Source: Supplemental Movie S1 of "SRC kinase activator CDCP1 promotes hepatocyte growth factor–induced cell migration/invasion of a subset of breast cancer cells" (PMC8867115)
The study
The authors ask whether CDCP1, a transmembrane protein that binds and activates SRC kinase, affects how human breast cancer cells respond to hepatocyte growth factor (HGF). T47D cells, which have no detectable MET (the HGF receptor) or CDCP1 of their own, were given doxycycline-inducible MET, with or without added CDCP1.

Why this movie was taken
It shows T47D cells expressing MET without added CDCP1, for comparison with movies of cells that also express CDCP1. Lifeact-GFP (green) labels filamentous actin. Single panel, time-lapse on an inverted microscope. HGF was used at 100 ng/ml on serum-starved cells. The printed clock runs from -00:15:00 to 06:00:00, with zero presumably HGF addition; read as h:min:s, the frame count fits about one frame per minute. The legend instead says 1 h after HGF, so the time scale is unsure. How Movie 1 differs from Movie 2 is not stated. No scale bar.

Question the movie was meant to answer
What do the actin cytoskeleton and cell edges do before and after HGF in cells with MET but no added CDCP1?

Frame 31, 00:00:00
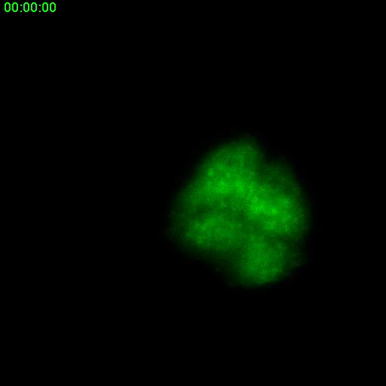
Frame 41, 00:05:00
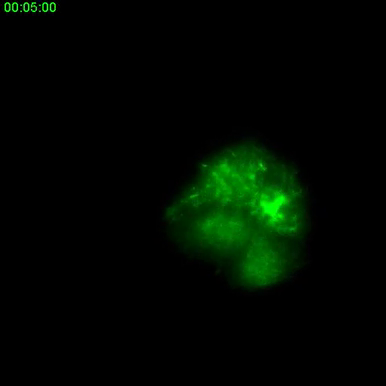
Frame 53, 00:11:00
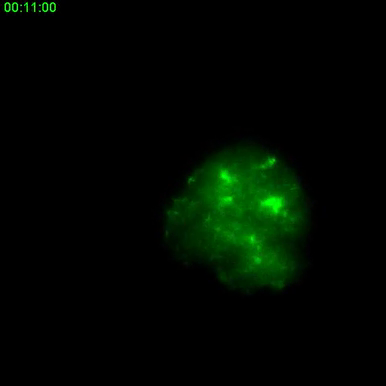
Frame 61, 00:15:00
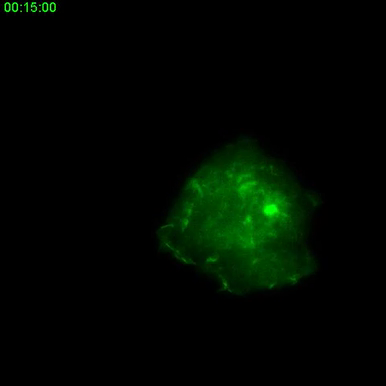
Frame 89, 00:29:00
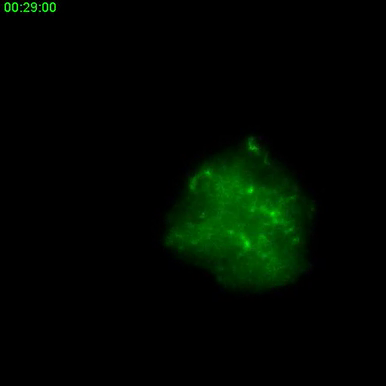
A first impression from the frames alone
Cell contacts switch from dim grooves before stimulation to bright F-actin ridges an hour later. At clock 0 and 5 min, Lifeact shows the contact regions as dark grooves between bright cell bodies. By 60-67 min a bright hub with arms occupies about the same lines, and the lower-left and upper arms point toward the original notches in the outline. The notes describe the network appearing but not that its contrast inverts along existing grooves. Scattering factors loosen junctions in many epithelia, so MET signalling without added CDCP1 may instead recruit actomyosin to contacts or raise them apically. Alternatively, the domed cells flattened and brought existing junctional actin into focus. The notes' summary reports no comparable network in Movie 2, so it may be particular to this island.

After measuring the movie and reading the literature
Actin lines replace cell grooves, maybe through refocus
In one of two small breast cancer cell islands given a growth factor, bright actin lines slowly replaced the dim grooves between cells over one to several hours, but the island's edge blurred as they appeared, so a change of focus or cell height may explain it.

The tests that would decide the cause cannot be run: there is no z-stack, no junction or myosin label, and no movie without HGF.

Before HGF the island is a cluster of hazy domes separated by dim grooves. Within 3-10 minutes of clock zero, motile actin patches light up on the cells and ruffles follow round the edge, as the authors report. As ruffling fades, actin lines radiate from the central meeting point. Hub contrast rises from +0.07 to +0.70 in an hour, and three of five segments, the upper, right and lower arms, go from dark to bright. The pattern builds gradually between about 15 and 60 minutes.

Do the lines follow the old grooves? At one hour this is not shown: grooves are only filled to neutral (-0.22 to -0.04) and match the one-hour ridges no better than rotated copies (p = 0.65 without, 0.22 with shifts). By about three hours they do, if the island may shift by 4-8 pixels: four of five early windows match at p of 0.02 or less, the fifth at 0.06, while early bright ridges mostly do not. So the first reader's picture is broadly right in place but early in time.

The count is one of two islands without CDCP1. In Movie 2, same cells, grooves fade but no network forms, and later ridges follow earlier bright places instead. The CDCP1 movies are too ruffled to score, so nothing follows about CDCP1.

The strongest result against biology is focus. As the network appears, the island edge blurs by 29%, tracking it with r = -0.84; in Movie 2 the edge stays constant and no network appears. Edges may also blur by thinning, so this is not proof. Brightness also drops by a quarter in 15 minutes after a stage jump. The paper's confocal image at 15 minutes of HGF shows border actin low in Mock cells, when this movie shows none. Increasing steadiness of the pattern does not help, because Movie 2 shows it too. Gradual onset and unchanged area leave room for a true increase at contacts, which I put at about 35%, against 50% for a change of imaged height.

The source paper shows no such time course in the text and figures viewed. The nearest opened work finds weaker cadherin-actin association in HGF-treated MDCK islands; contact reinforcement under HGF is also known in kind. What is left as new is one island's live time course, cause untested.

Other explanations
(1) True rise of F-actin at contacts after HGF, about 35%. For: gradual onset, lines lie on former grooves at 3 h. Against: edge blur in step, absent in Movie 2, no label for junctions.
(2) Dorsal ruffles collecting over contacts, about 10% as the main cause, likely for the first hub. For: merging and splitting patches at 20-50 min; Fig. 4B top view shows ruffles massed centrally in Mock. Against: lasting lines, 10-min self-correlation 0.66-0.78 after 1.4 h. But that steadiness is no proof of a network: Movie 2, without one, also goes from 0.12 to 0.59-0.68.
(3) Change independent of HGF, about 5%, untestable without vehicle.
(4) Saturation or splice artefact, under 2%: none seen.

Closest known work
Nearest opened: PMC5379206, MDCK islands with HGF: E-cadherin turns dotted along actin, less E-cadherin/F-actin colocalisation, lower intercellular tension at 3-9 h; same question, opposite direction, fixed stains in confluent expanding islands. PMC3215179 (opened) cites myosin-dependent vinculin recruitment to contacts in HGF-treated MDCK: reinforcement under HGF is known in kind, no live actin. PMC3313965 (opened): Mtss1/Rac1 drives F-actin to junctions and resists HGF scattering in SCC9 cells, under Mtss1 overexpression. PMC8867115 (source, opened): ruffles only. PMC7140442 (abstract only): EGF fragments the circumferential actin bundle. PMC9264614 (abstract only): growth-factor dorsal ruffles in Hep3B. Left as new: only the live time course in one T47D+MET island, cause unknown.

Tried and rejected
Exact inversion on the same lines by one hour: not shown. My first reading, that grooves and late lines do not coincide, was too strong: with rigid shifts allowed they coincide at about 3 h. An early free-shift distance test gave p = 0.10-0.55 for grooves in the output seen and was cut off; it also gave one match of early ridges (frames 1-5) to the late network, p = 0.00. Rigid late template on clock-0 frames: -0.023, inside the null. Growing steadiness as evidence for a network: rejected, Movie 2 shows it too. Lasting spreading: not supported by area, though area peaks at 15,762 px at 17 min. Single focus jump as sole cause: not supported. Outline compaction: solidity 0.948 and 0.947, no change.

